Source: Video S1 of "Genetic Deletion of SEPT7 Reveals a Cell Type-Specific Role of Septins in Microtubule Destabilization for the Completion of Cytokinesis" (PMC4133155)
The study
The authors made mice in which exon 4 of Sept7, the gene for a core subunit of the septin cytoskeleton, can be cut out by Cre recombinase. They compare cell division with and without SEPT7 in several cell types, including fibroblasts and blood cells.

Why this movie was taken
It follows live division in tail fibroblasts from Sept7 flox/flox mice (the paper describes its tail fibroblast lines as immortalized with SV40 large T) after Cre transduction. Deletion is not complete in such cultures, so cells with and without SEPT7 can be present together. The images are label-free differential interference contrast (DIC), in a single panel; no colour or marker reports SEPT7. The cell the authors point to is at middle right. There is one frame every 10 min, and the printed label counts frames, from "1 x 10min" to "30 x 10min" (300 min). Cells were kept at 37°C in a humid chamber. No scale bar is visible in the frames seen.

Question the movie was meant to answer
How does division proceed in Cre-transduced Sept7 floxed fibroblasts, and what becomes of the cell at middle right over the recording?

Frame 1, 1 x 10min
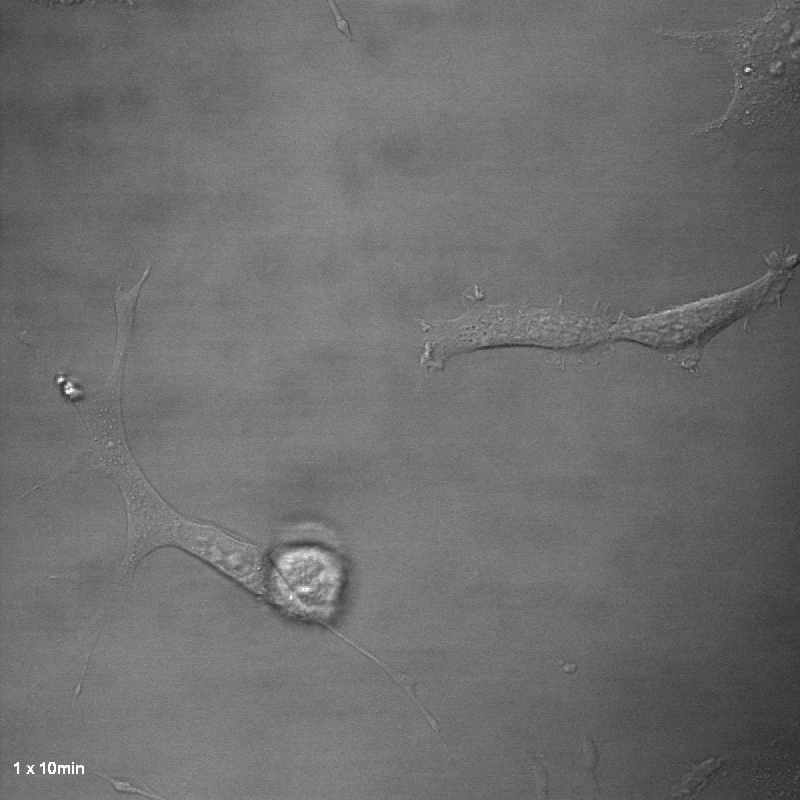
These fibroblasts divide by rounding up, separating their chromosomes, then closing an actomyosin ring between the two daughters. The ring leaves a thin intercellular bridge with a midbody, which ESCRT proteins cut while the daughters spread and pull apart. In other mammalian cells, septin filaments, with SEPT7 as a core subunit, support the furrow and stabilise the bridge until it is cut. Cre should remove SEPT7 from many cells here, so the recording tests which step needs it: furrowing, which takes minutes, or abscission, which takes hours. Failure at either could leave a binucleate cell. DIC cannot tell which cells have lost SEPT7.

Most cells are in interphase now, flat and adherent with long tapering processes. The cell in the lower left is thick, compact and highly refractile, which suggests mitotic rounding, though no chromosomes or furrow are resolved and a detaching or dying cell could look similar. It abuts or overlies a spread neighbour, and the thin fibre beyond it could belong to either cell. At middle right, two spread bodies meet at a narrow waist, with small ruffles and spikes at their edges. They are probably daughters still joined after an earlier division, but two touching cells, or one cell with a constriction, cannot be excluded from one frame.

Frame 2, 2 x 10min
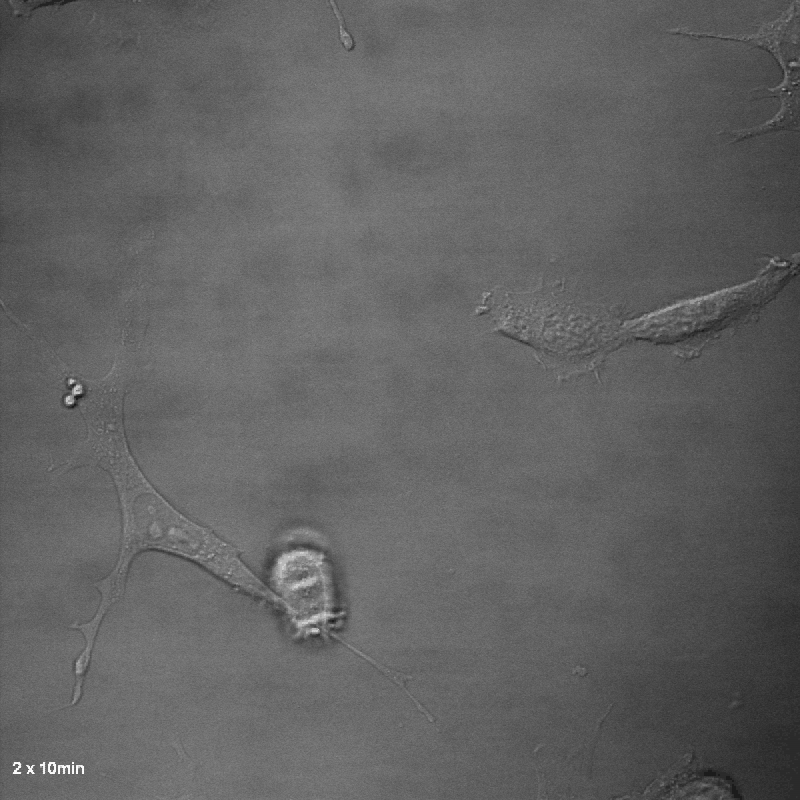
The compact cell at lower left is now more convincingly in mitosis. It has lengthened within 10 min, and a bar lies across its middle, at right angles to its long axis. This is probably the chromosomes on a metaphase plate seen edge-on, perhaps just before or at anaphase onset, though DIC cannot confirm that they are chromosomes. No furrow has formed. The folds and small protrusions at its lower end may be cortical blebs or remaining adhesions. The spread neighbour keeps its own interphase nucleus, with nucleolus-like bodies, now shifted away from the contact, so it is probably a separate cell that the mitotic one overlies.

At middle right, the left body has pulled in its far end and broadened into a ruffled margin, while its partner stays stretched. The waist persists as the two change shape independently, which fits joined daughters but does not prove a bridge. Migration alone could explain this remodelling, and no abscission is visible.

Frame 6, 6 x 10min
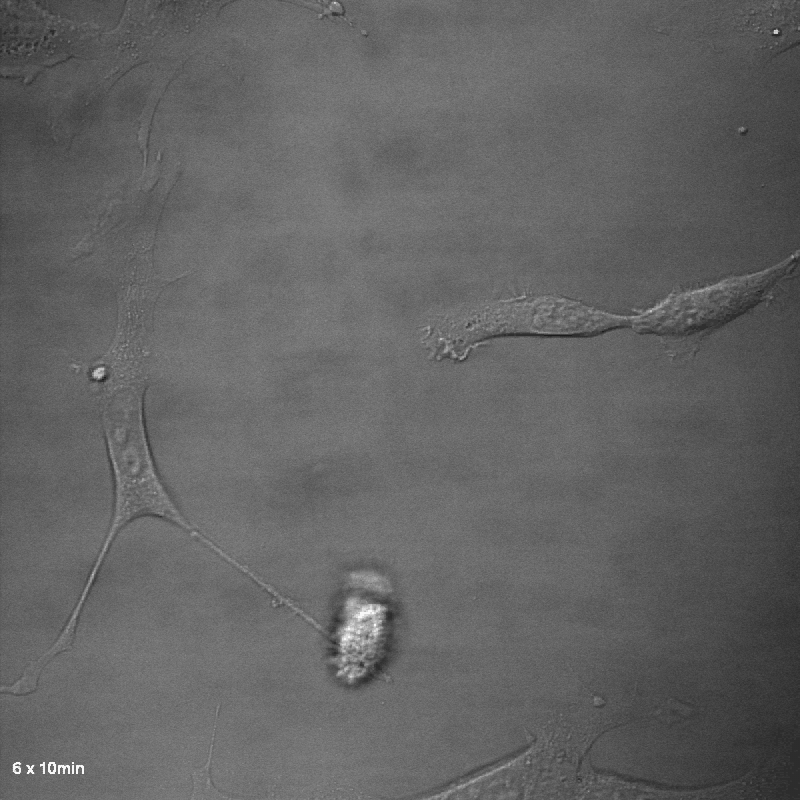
The lower-left mitotic cell probably began to divide right after its metaphase-like state. Within 10 min the bar was gone and the body had become two blebbing lobes meeting at an oblique cleft, as expected when a furrow closes after anaphase, with cortical turbulence that septins probably help restrain. By the next frame the cleft could no longer be followed, and the cell drew into one compact, granular, refractile body. Daughters stacked out of focus, furrow regression, or death in mitosis are all possible. The fibre runs from the spread neighbour past this cell, so it is probably the neighbour's tail, drawn out as that cell migrates away and its tip slowly shortens. The mitotic cell has shifted along it.

At middle right, the left body has reversed its earlier retraction and re-extended a ruffling front, with its own nucleus now visible. The waist, still broad at 4 x 10min, narrowed to about half that width in 20 min and is now a slender, continuous neck. This fits daughters pulling on an uncut connection, but also one binucleate cell pulling itself apart by opposed migration, which 3T3 cells can do after a failed division (PMC9730121).

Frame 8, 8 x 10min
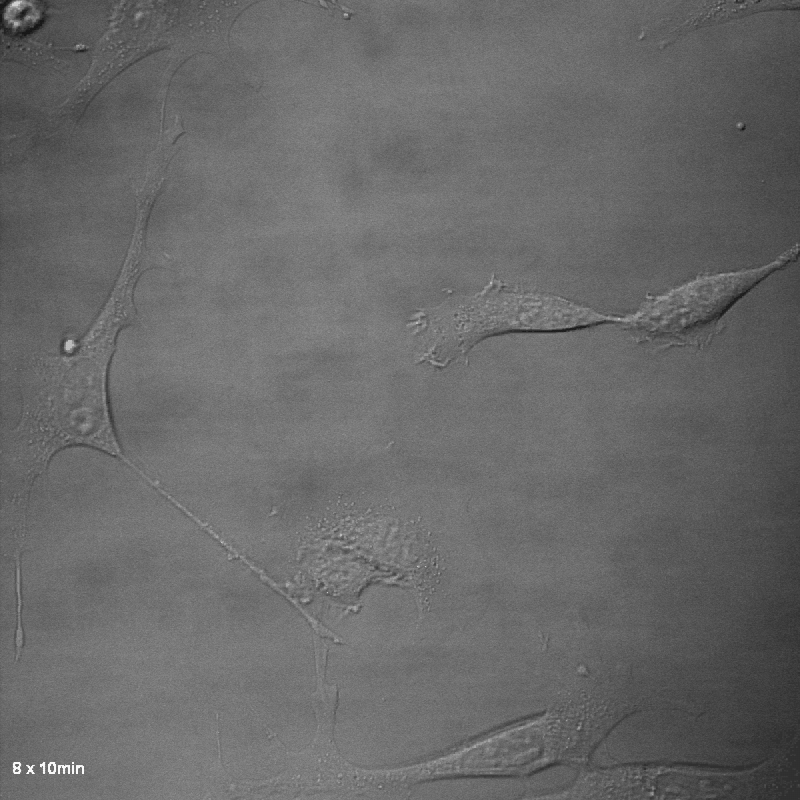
The lower mitotic-looking cell has re-attached and spread, probably as two overlapping daughters. Over 20 min its compact, refractile form became a smooth dome with a beaded margin, then a thin, ruffled sheet. Such rapid flattening fits mitotic exit, when cells rebuild focal adhesions and actin protrusions, and makes death in mitosis less likely. A ridge now crosses the sheet and separates a paler granular area from a second one beside it, as a margin of one daughter lying over the other would. A fold in a single binucleate cell could look similar, because the nuclei are not resolved, and its SEPT7 status is unknown.

The neighbour's fibre now ends freely beyond this cell, confirming that it is the neighbour's tail; the neighbour keeps migrating away.

At middle right, the left body fans out a broader ruffling front while the neck thins to about half its width 20 min earlier and stays continuous. Traction from migration is stretching the connection without severing it.

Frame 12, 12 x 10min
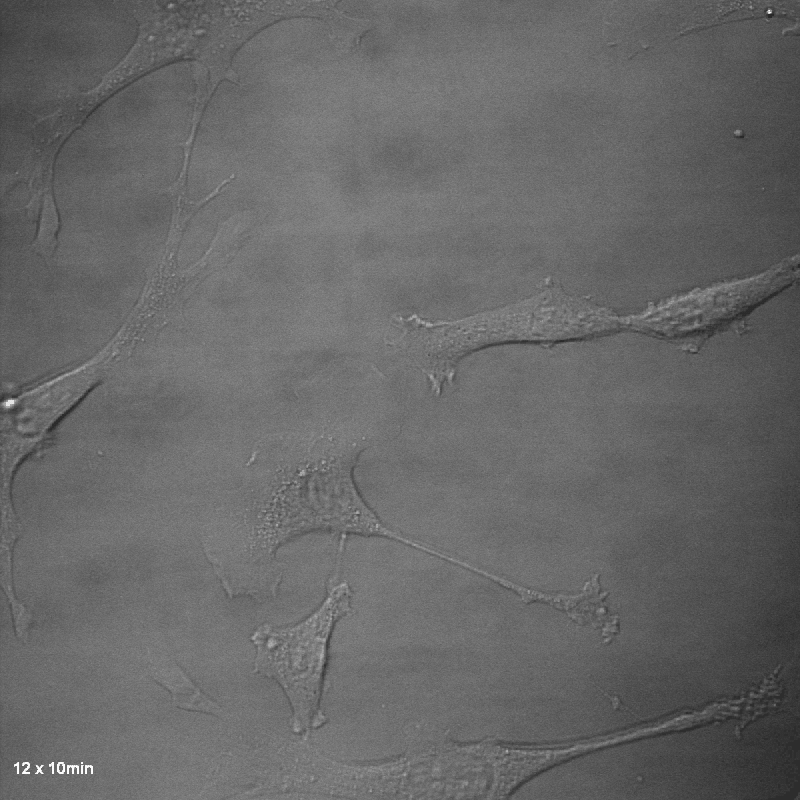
The cell that had just left mitosis resolves into two separate bodies, so its furrow probably did complete and the daughters had overlapped as they flattened. A gap opened by 11 x 10min between a granular upper body and a smaller lower one. They then moved apart, held by two thin strands, of which only one is evident now. One strand may be the midbody bridge and the other an adhesion or retraction fibre; DIC cannot show whether the remaining one is continuous, so abscission is unproven. The lower body has no clear nucleus, so unequal division or fragmentation remains possible. The upper body sends out a long process with a ruffled tip within about 20 min, as expected when migration resumes. The neighbour's tail lost its hold and recoiled within 10 min.

At middle right, the neck shortened and opened to about three times its width by 10 x 10min, then narrowed again without parting. A mature midbody bridge would probably stay narrow when pulling slackens, so such easy reopening suggests a wide, shared cytoplasmic connection between the two bodies.

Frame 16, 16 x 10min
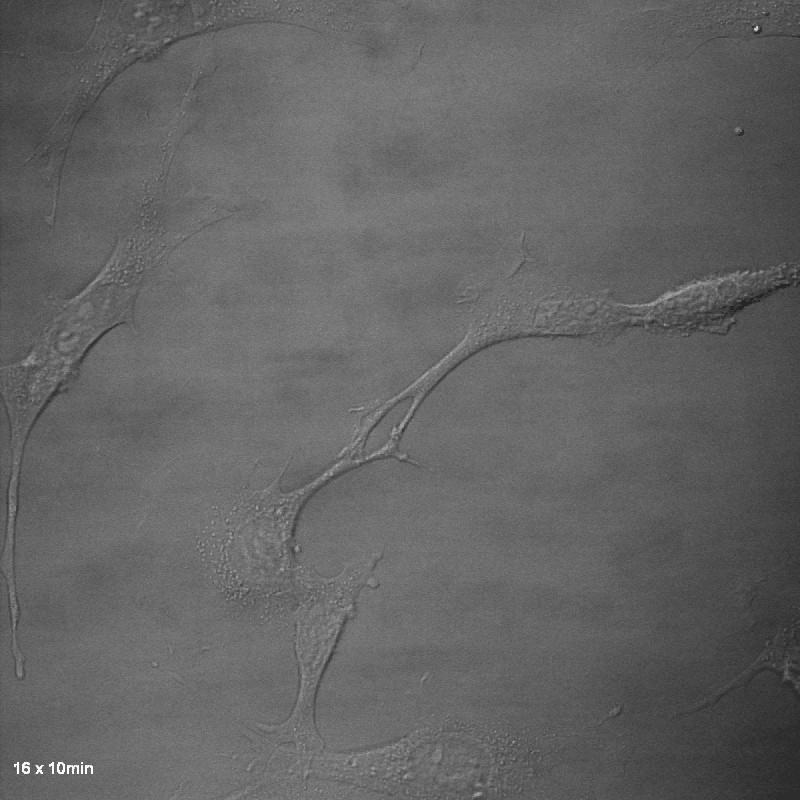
The daughters of the recent division have probably lost their remaining strand, about two hours after the metaphase-like stage. It became incomplete, then shortened within 10 to 20 min to a stub and finally a knob on the upper daughter's edge. Abscission leaving a midbody remnant would look like this, but so would a breaking adhesion fibre. The lower daughter flattens, and a nucleus-like oval makes fragmentation less likely. Its ruffled margin later touches the upper daughter again, so this new contact need not be a bridge.

The upper daughter repolarises, withdrawing its long process within about 20 min and meeting the left body of the middle-right pair as that cell advances. Their broad contact then opens into slender strands as the cells pull, probably on cell-cell adhesions. Bridge-like strands can therefore form between cells from different divisions.

The older middle-right neck was drawn out long and thin again at 13 x 10min, as slender as at 8 x 10min, but has since reopened to about three times that width. The reopening began as the left body ran into the upper daughter and lost its free front, so contact may have stopped the traction that stretched the neck. The right body stays compact and ruffled.

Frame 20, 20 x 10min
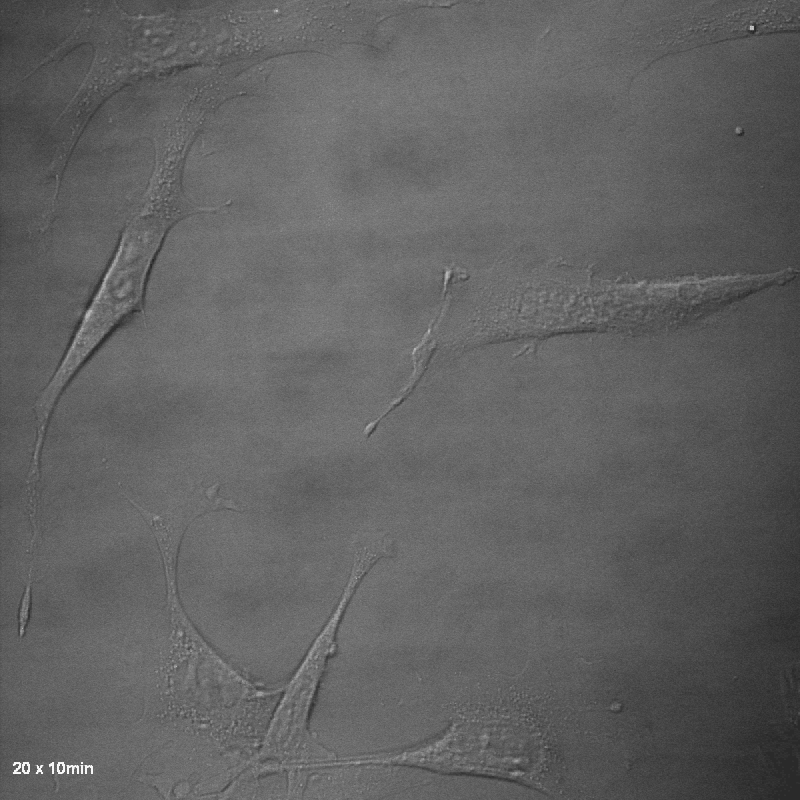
The middle-right pair has probably failed abscission and is merging into one cell. The neck went on widening, to about four times its thinnest by 18 x 10min, with thin lamella at its sides; only a notch was left at 19 x 10min, and now one tapered body shows no waist. A round body in the right half shifts toward the former waist, so its contents are moving into the shared space. Rejoined daughters would hold two nuclei. In human fibroblasts replated from suspension, a septin ring holds the bridge back from regressing, and cells that lose it become binucleate (PMC6702736). However, DIC resolves neither two nuclei nor SEPT7 status, and a single cell that was only constricted remains possible.

The contact between this pair and the upper daughter of the lower division was drawn into one thin, beaded tether, then snapped by 19 x 10min, leaving a stub on the pair's left body. It gave way under traction, probably as adhesions failed. The neck was already widening while the tether held, so its loss did not start the merger, though it may have hastened the end. The upper daughter repolarised, extending a process away from the tether before it broke. Its sister elongates beside it, still in contact.

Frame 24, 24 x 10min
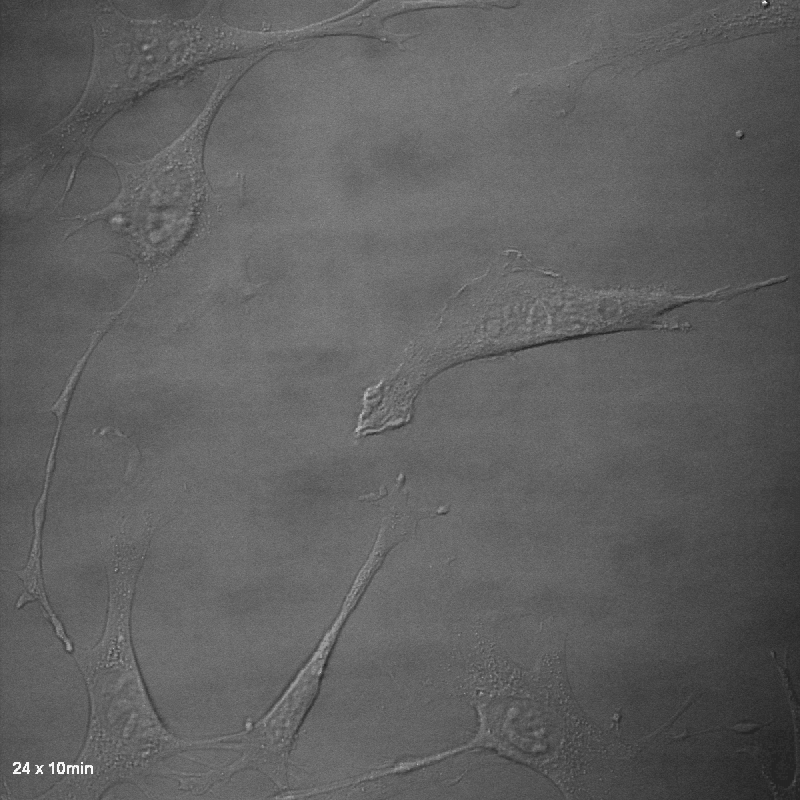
The middle-right cell now behaves as one polarised migrating unit, which supports rejoining after failed abscission. The stub left by the snapped tether widened within 10 to 30 min into a ruffled lamella, probably by Arp2/3-driven actin assembly, while the opposite end narrowed into a tail. No waist has returned in 40 min, making temporary overlap of two daughters less likely. The round body that lay in the right half before the merger has moved past the former waist and closed about a third of its distance to the left nucleus since 18 x 10min, so the two halves are now drawing together inside one outline. It is only about a third as long as a nearby fibroblast's nucleus, closer to a nucleolus or vacuole, so it is not itself proof of a second nucleus. A cell that was merely constricted earlier remains possible.

The lower pair keeps parting: the left cell moves away and their broad contact is drawn into thin strands. These could be adhesions re-formed after the earlier separation or a lingering bridge, so abscission there is still unproven.

The upper-left fibroblast spreads around a nuclear region with several nucleolus-like bodies, as its body moves off and leaves its tail as a thread. More than one nucleus is possible there too, but unresolved.

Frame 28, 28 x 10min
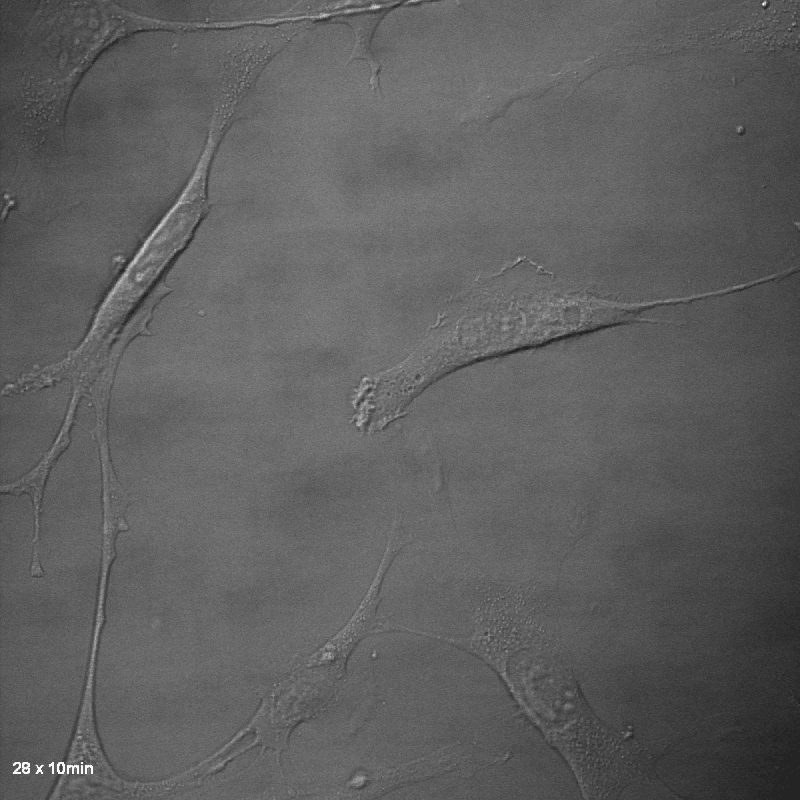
The middle-right cell holds together as one polarised unit, now 80 to 90 min after its waist disappeared, which makes simple overlap of two daughters still less likely. Its ruffling front makes little net advance while the opposite end thins into a longer tail, so protrusion is probably balanced by rear adhesion. The granular nuclear region, with the small round body at its tail end, runs about twice the length of a nearby fibroblast's nucleus. Two nuclei lying end to end would give this, but no boundary between them is resolved, and SEPT7 loss cannot be read from DIC.

The upper-left fibroblast contracts from a spread polygon into a thick spindle within 20 min, and its nuclear region lengthens with it, probably squeezed by actomyosin tension. Its lower edge then advances along the thread and meets the lower-left cell's process, so the thread left behind earlier is being taken up again by the body.

The lower pair remains linked by drawn-out strands, and the right cell flattens and gains a thin contact with another neighbour. Such strands therefore remain poor evidence for a bridge.

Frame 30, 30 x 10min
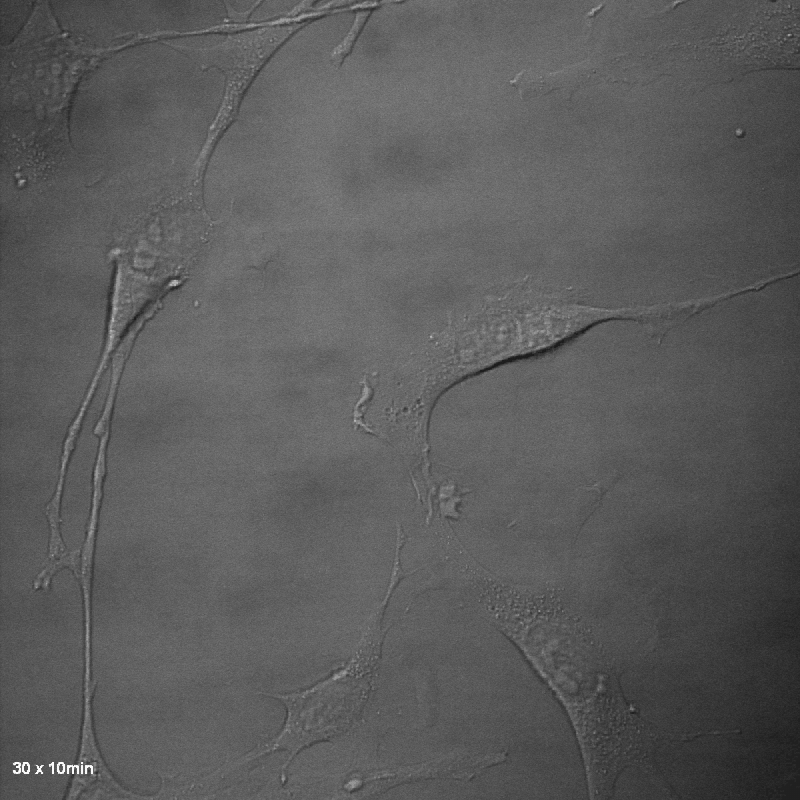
The middle-right cell ends the recording as a single migrating cell that is turning, 100 to 110 min after its waist vanished. Its old front flattens into a thin lamella with one residual ruffle, while a branched process grows from its flank by 29 x 10min and reaches toward the lower cells within another 10 min, ending in ruffles. The round vesicles behind the old ruffle could be macropinosomes. The long tail stays anchored. The small round body near the tail is no longer distinct; as it was nucleolus-sized, losing sight of it says little about how many nuclei the cell holds. Failed abscission with a late merger remains the best reading, but DIC shows neither binucleation nor SEPT7 loss.

The upper-left fibroblast reverses its contraction, spreading thinly around its nuclear region, probably as tension relaxes, while its lower end tapers into a strand. The second strand beside it runs on into the lower-left cell, so it is that cell's process lying along the fibroblast rather than part of the fibroblast.

The lower pair's link thins further, still without proof of abscission, while the right cell loses its thin contact with its other neighbour by the last frame.

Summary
Fibroblasts divide by rounding up, segregating chromosomes and furrowing, then re-spreading while a thin bridge is cut. In other mammalian cells, septins support the furrow and stabilise the bridge.

The middle-right cell started as two bodies joined at a waist (1 x 10min), probably daughters of an earlier division. As the left body pulled, the waist became a slender neck (6 x 10min), thinnest at 8 and 13 x 10min, with a partial reopening between. It never visibly parted. From 14 x 10min it reopened, to about four times its thinnest width by 18 x 10min, and was gone by 20 x 10min. One polarised cell then re-formed a ruffling front and turned until 30 x 10min.

The lower-left cell probably showed a metaphase plate at 2 x 10min, became two blebbing lobes at a cleft at 3 x 10min, and re-spread by 8 x 10min as what look like overlapping daughters. They separated by 11 x 10min, and their remaining strand was probably lost by 16 x 10min. They then touched again and pulled apart. Neighbouring fibroblasts crawled, stretched and recoiled throughout.

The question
The movie answers partly. The middle-right cell most likely failed late: its daughters stayed joined for at least 170 min, then merged instead of separating (thin necks at 8 and 13 x 10min, widening from 14 x 10min, single cell from 20 to 30 x 10min). Contents of the right half then moved past the former waist toward the left nucleus (18 to 24 x 10min). This points to abscission or bridge stability rather than furrow ingression, although its mitosis and furrowing preceded the recording. Elsewhere, Cre treatment of Sept7 flox fibroblasts gives multinucleated cells (PMC4730212), which fits. DIC does not prove two nuclei, and a constricted single cell, or a binucleate one trying to pull itself apart, remains possible. The lower cell did form two bodies (11 to 16 x 10min), so failure was not universal. Without a SEPT7 marker or control panel, neither outcome can be assigned to SEPT7 loss.

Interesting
First, the neck reopened easily: it tripled in width between 9 and 10 x 10min, narrowed again, and began its final widening as the left body met another cell (13 to 14 x 10min). Traction from a free front may hold an uncut connection thin, so that contact, by stopping it, lets the halves merge. The tether to that cell snapped only at 18 to 19 x 10min, too late to have started this. Confidence is low, from one cell. Blocking or laser-releasing the front, with labelled membrane, septin and midbody, would test it.

Second, the stub left by the snapped tether became a ruffling front (20 to 24 x 10min). Recoil or loss of contact may trigger local Rac and Arp2/3 activity. I am fairly sure of the sequence, but not the cause. Rac biosensors and Arp2/3 inhibition after cutting would test it.

Third, the lower cell blebbed violently from 3 x 10min yet still gave two bodies. A weakened cortex might survive division, though blebbing can be normal. Confidence is low. Faster imaging with chromatin and myosin markers, then SEPT7 staining of the same cells, would test it.

